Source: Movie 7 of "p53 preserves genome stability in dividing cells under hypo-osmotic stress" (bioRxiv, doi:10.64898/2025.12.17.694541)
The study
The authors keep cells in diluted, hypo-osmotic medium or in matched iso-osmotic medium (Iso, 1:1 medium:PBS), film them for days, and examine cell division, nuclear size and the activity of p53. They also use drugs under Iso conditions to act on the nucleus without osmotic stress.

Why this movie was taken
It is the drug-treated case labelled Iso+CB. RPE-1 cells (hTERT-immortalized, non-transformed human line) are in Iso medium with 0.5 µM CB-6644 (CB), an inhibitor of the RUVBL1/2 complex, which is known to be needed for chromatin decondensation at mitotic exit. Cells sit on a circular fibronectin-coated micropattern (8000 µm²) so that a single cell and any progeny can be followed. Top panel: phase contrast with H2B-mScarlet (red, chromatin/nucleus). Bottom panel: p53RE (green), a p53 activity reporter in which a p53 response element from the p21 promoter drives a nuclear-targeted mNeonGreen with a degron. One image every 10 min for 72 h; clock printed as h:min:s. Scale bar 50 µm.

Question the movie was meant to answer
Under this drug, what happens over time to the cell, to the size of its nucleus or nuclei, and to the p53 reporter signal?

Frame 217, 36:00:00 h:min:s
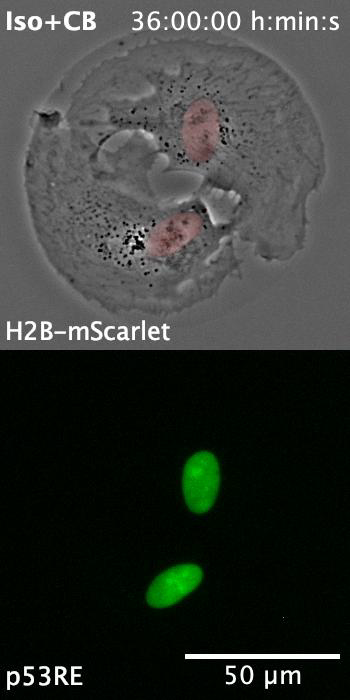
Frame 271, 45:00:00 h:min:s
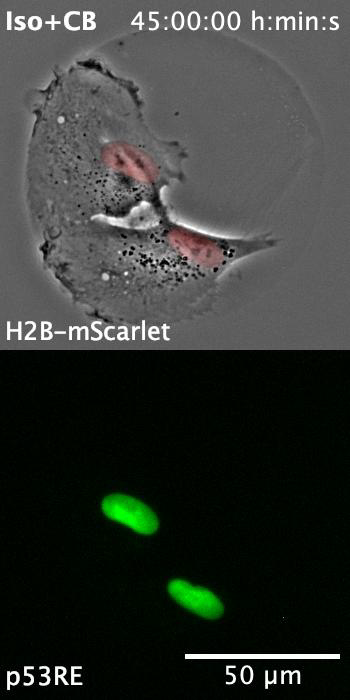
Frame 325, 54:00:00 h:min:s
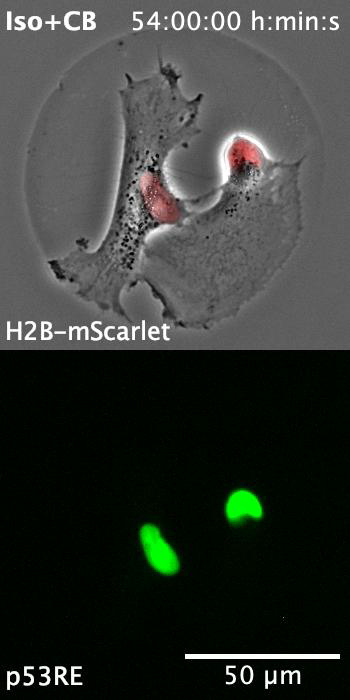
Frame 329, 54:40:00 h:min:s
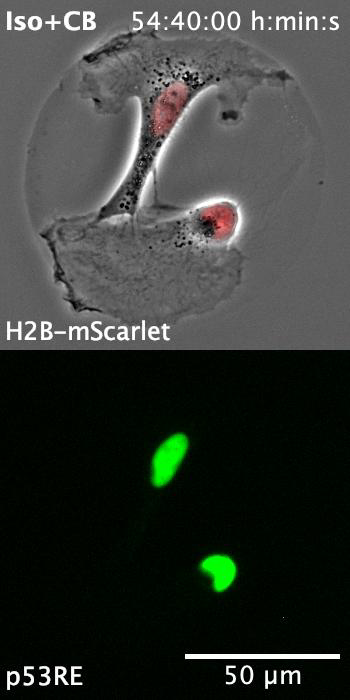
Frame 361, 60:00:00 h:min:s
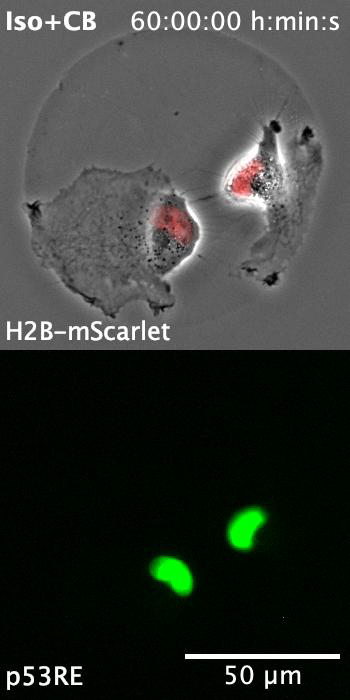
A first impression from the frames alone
The undivided sisters get smaller instead of overgrowing. The frames show two cells that stay undivided for about 59.5 h. They give up island area from about 39-42 h, and their projected nuclear areas fall from about 165-195 to about 75-135 µm². In other work, RPE-1 cells held by p53-p21 or CDK4/6 inhibition keep growing and become large and flat with larger nuclei. The opposite trend here suggests that growth is limited separately from the cycle. RUVBL1/2 also supports mTORC1-family kinase assembly, ribosome biogenesis and transcription, so low biosynthesis could cause both the small nuclei and the p53 response (inference). Small nuclei would then be a readout of poor growth rather than the p53 trigger. Thickening or rounding could lower projected area without any mass loss.

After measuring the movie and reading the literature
Drug-arrested sister cells shrink back late
In one filmed pair of undivided sister cells under a RUVBL1/2-blocking drug, the cells first spread for about a day and then pulled back while both nuclei came to look about 40% smaller, unlike the non-dividing cells in three comparison movies; whether the cells lost volume or mass was not measured.

What cannot be decided comes first: nothing here measures mass, cell volume or nuclear height, there is one CB pair, and no arrested untreated pair exists in the movies. Cause and mechanism are untested.

What is seen: after dividing at about 13 h the two sisters do not divide again. Nuclear area falls in 2 of 2, from 190 and 179 µm² (16-36 h) to about 155, then to about 90-110 after 48 h. The reporter channel, blind to the phase halo, gives the same fall. Pair spread area drops from about 7000 to 3900 µm². None of the 3 non-dividing comparison movies (Hypo pair, importazole pair, non-mitotic Hypo cell) does this; all three keep spreading.

The sisters did not simply fail to grow. For about 20 h they spread further, and H2B per nucleus rose 1.7-fold. The nuclei then shrank in two steps of about an hour, near 37 and 48 h, in both sisters. Step 1 accompanies a 24% loss of spread area, step 2 only 9%. After 48 h area varies inversely with local halo, and 3 of 3 checked dips partly rebound in both channels, so some of the loss is reversible shape.

Several results oppose a shape-only account. In one sister step 1 happened with no local halo, and late flat-looking frames (13 and 24 of 142) still show about 125 µm², about two thirds of the full loss. Flatness judged by halo is crude, and whole-cell retraction can let a nucleus heighten without local halo (inference), so the split between height and volume stays open.

For reduced growth there is one indirect sign. From 40 to 60 h total H2B rises 9% here, against 37%, 57% and 91% in the comparison movies. RUVBL2 loss lowers nascent RNA (abstract) and R2TP matures TOR and Pol II (abstracts). H2B is a transgene, so this is a hint.

The link to p53 is limited by timing. The reporter rises before mitosis and keeps rising to about 32 h in both sisters, with nuclei steady near 180-190 µm². Late shrinkage therefore did not start it. Why early nuclei stayed small is not tested.

The paper plots CB nuclei to 9 h after mitosis and as a 72 h endpoint; the CB/Iso ratio read from them falls from about 0.87 to 0.62. The endpoint may include late shrinkage (inference). Nearest opened paper: arrested RPE1 overgrow unless mTOR is blocked. New here is only this pair's time course.

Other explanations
(1) Biosynthetic limitation is the main cause of both small cells and small nuclei (first reader), about 25%. For: near-flat H2B; loss persists in flat frames; RUVBL roles in Pol II/TOR assembly (abstracts). Against: about 20 h of spreading and 1.7-fold H2B rise first; abrupt steps. H2B is a transgene, not a mass measure.
(2) Thickening only, volume constant, about 10%. For: halo anticorrelation, partial rebounds, constant H2B across step 2. Against: flat-frame areas stay near 125, not 180-190 µm². Constant H2B does not show constant volume.
(3) An unhealthy or phototoxically stressed pair, not the drug's specific action, about 10%. Against: 3 of 3 comparison movies with the same protocol keep spreading. Not excluded with one pair.
(4) Imaging artefact, under 5%. Against: green and red agree, edges sharp, retraction visible by eye.

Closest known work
Nearest: PMC10659931 (opened passages). Palbociclib-arrested RPE1 keep growing in G1 and Torin1 constrains their size. Same: arrested RPE1, growth separable from the cycle. Differs: no RUVBL inhibitor; bulk volume. What is left as new: one CB pair that spreads and then retracts with nuclear area falling, filmed over time.
PMC10308086 (opened passages): nuclear shape follows cell shape at fixed volume. Same principle as the shape part; no drug or arrest.
PMC11354775 (opened passages): CB-6644 in myeloma lowers E2F/G2M/MYC targets; notes TP53-pathway upregulation elsewhere. No morphology in passages read.
PMC9519968 (abstract only): RUVBL2 depletion lowers nascent RNA. PMC8278493, PMC6494491 (abstracts only): R2TP in TOR and Pol II maturation.

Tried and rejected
Fixed red threshold inflated areas as intensity rose; replaced by half-max. Two spread masks failed on empty island; replaced. Halo trimming of red masks tested with green: fall stands, rebounds shrink. My earlier statement that each step coincides with a bright-halo tail was wrong for sister 0 at step 1 and is withdrawn; 'most of the loss is shape' is withdrawn too. Defocus rejected. Green totals after 48 h unused because of clipping.

